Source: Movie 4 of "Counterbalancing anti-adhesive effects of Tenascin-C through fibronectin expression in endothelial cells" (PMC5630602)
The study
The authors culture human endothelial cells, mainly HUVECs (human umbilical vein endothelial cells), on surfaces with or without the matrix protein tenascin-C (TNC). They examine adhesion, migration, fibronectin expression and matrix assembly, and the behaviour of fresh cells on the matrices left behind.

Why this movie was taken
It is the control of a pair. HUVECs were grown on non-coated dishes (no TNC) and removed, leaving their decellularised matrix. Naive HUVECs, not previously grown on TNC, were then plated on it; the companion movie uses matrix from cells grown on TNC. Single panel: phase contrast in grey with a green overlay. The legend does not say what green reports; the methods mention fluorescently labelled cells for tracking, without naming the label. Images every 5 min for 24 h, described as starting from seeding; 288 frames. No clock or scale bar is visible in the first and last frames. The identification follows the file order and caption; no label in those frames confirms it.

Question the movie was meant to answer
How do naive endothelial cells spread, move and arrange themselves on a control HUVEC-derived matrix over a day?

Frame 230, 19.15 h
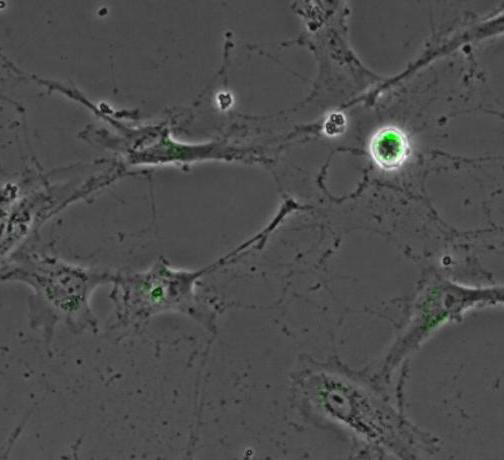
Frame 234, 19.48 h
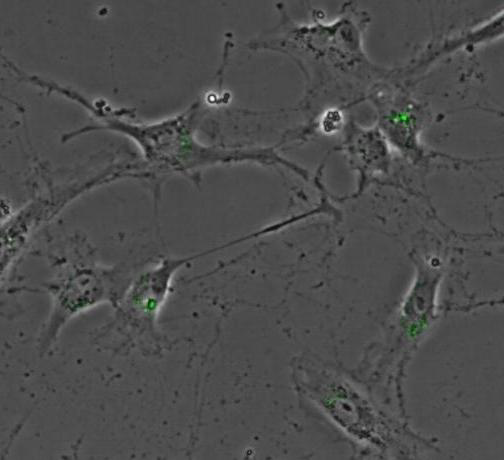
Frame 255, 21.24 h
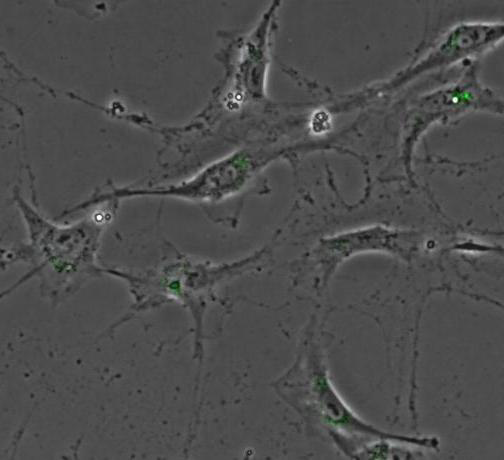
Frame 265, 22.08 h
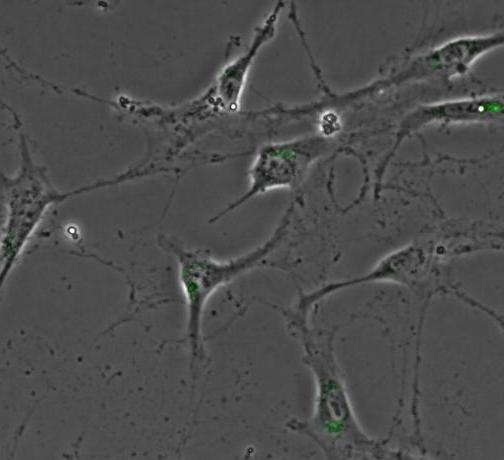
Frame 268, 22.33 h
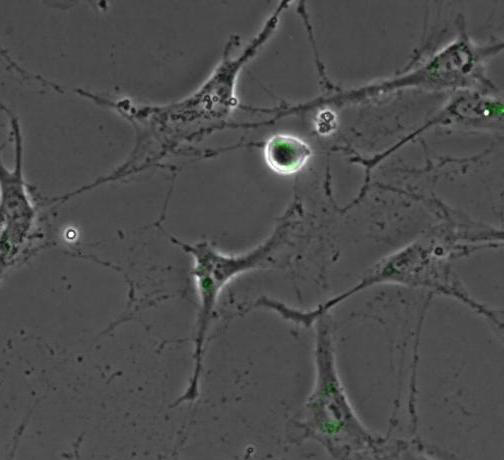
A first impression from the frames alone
The cut-off tip of an endothelial process appears to become a self-moving, anucleate fragment. Seen: the process ends in a broad, growth-cone-like triangle at 19.48 h. Its link to the cell body thins and is gone by 19.82 h. The dark tip then lies free, alternates between spindle and triangle, and travels about three rounded-cell diameters by 21.24 h. Known: keratocyte fragments and other cytoplasts can crawl without a nucleus. Inference: the tip kept enough actin, myosin and adhesion to move. If so, rear release can produce motile cell pieces as well as passive trails. An unseen thread or the overlying neighbour's arm could instead have dragged or supplied it.

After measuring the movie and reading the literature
Severed endothelial cell tip appears to crawl alone
In one event in one movie, the tip of a long arm of a human endothelial cell broke off without a visible nucleus and moved away across old matrix for about an hour and a half, changing shape as it went, while the cell it came from stayed behind and later divided.

This is one event, in 1 of 5 movies. No DNA stain, actin marker, inhibitor or faster sampling exists for it, so absence of a nucleus and self-propulsion are inferences.

Seen. A human endothelial cell with a bright green inclusion held a long thin arm across the old matrix from about frame 200. The arm's end pulled back around frame 228, then re-spread as a small triangle with its own lamella by frames 230-233, before any neighbour touched it. Between frames 236 and 238 the shaft thinned, beaded and parted; the dark ridge along its axis falls to the level of matrix debris. The tip then put out a broad thin front, drew in a dark rounded rear and moved right. It covered 164 px net in 95 minutes, 18 of 19 steps in the same sense, and left the field at about frames 258-260. In the stricter window, free of the neighbour's arm and of the image edge (frames 240-253), it covered about 102 px in 65 minutes, 12 of 13 steps rightward. It was spindle-shaped, three-armed, then spindle-shaped again. Static matrix shifted no more than 2.2 px. The parent stayed on the left and cleaved in two at frames 287-288.

Inferred. The piece shows no green and no visible nucleus or nucleolus, and the parent kept enough nuclear material to divide, so the piece is probably anucleate. The lamella-led shape cycle suggests it moved itself.

Against. A neighbour's arm touched the tip at frames 234-239 and may have pulled on it or added material; the first step may be partly segmentation. From about frame 247 a strand links the piece to the right edge, so off-screen pulling could explain the second half. Motion came in bursts, one of 23 px when an arm let go. The parent also drifted rightward. A thread too fine to see cannot be excluded. 'Rear release' is not established: the process was an arm that had retracted and re-spread. The strongest stretch is frames 240-245.

Elsewhere. None of the four other movies showed a repeat, but the survey was sparse and my detector missed the known case. Look-alikes in movies 1, 2 and 5 are floating flakes.

Literature. The source paper's searched text, Figs 3 and 5 and supplement do not report it. Motility without a nucleus and fragmentation by competing leading edges are known. What remains new is one endothelial example. Verdict: the observation is real, self-propulsion is likely but unproven, and it is a new case of a known capacity.

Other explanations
1) Dragged by an unseen tether, or recoil of an attached thread (0.16). For: fine fibres cross the area, including an arc to the lower-right cell; a strand joins the fragment to the right edge from about 247; bursts, including 23 px at 249-250, fit release under tension. Against: it lasts 95 min, turns, and at 239-243 is led by a lamella whose front ends inside the field.
2) The mass came from the neighbour's arm (0.07 as sole source; minor contribution possible). For: the arm joins the tip at 234-235 and the piece hangs from it at 238-239. Against: triangle and lamella exist at 230-233 before contact, and the piece is off the arm by 240. It would still be a severed moving piece.
3) A small nucleated cell (0.05). Against: no second nucleus along the process at any frame examined from 200 to 237. Untested without a DNA stain.
4) Floating debris (under 0.02). Such flakes exist (movie 1 frames 14-17, movie 2 frames 74-80, movie 5 frame 60), but appear abruptly and tumble.
5) Drift, focus or splice artefact (under 0.01): drift <=2.2 px.

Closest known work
Nearest opened: PMC2645504, a model of cytofission that reviews cells torn into pieces by several leading edges and moving keratocyte fragments (Verkhovsky). Same: traction-driven fission and motile pieces. Differs: Dictyostelium, multinucleate cells or mechanically started fragments. Also opened: PMC7500557, whose introduction states that enucleated cells polarise and migrate in 1D and 2D (citing Goldman 1973 and Graham 2018, neither opened). Differs: artificial enucleation of fibroblasts and fibrosarcoma cells.
Abstract only: PMC13419584, motile anuclear neutrophil cytoplasts in lung capillaries; PMC12341899, enucleated unicellular organisms; PMC5206284, model of lamellipodial fragments.
What is left as new: a single example of an unmanipulated endothelial process tip. The endothelial search returned none, but this was title/abstract search of open papers only; older microplast and cytokineplast papers were not reachable.

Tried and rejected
Automatic search for small isolated moving objects (a check gave no output; a check ran on main and movie 5): many false tracks and it missed the known fragment, so it is not negative evidence. The first tracker jumped objects at frame 246 (path 291 px) and was replaced by the hand-seeded track in a check. Objects in movie 2 (frames 74-80), movie 1 (14-17) and movie 5 (60) were checked as repeats and rejected as floating debris. Linking the dark strand at the right edge after frame 266 to the returning fragment was rejected: identity is lost off screen.

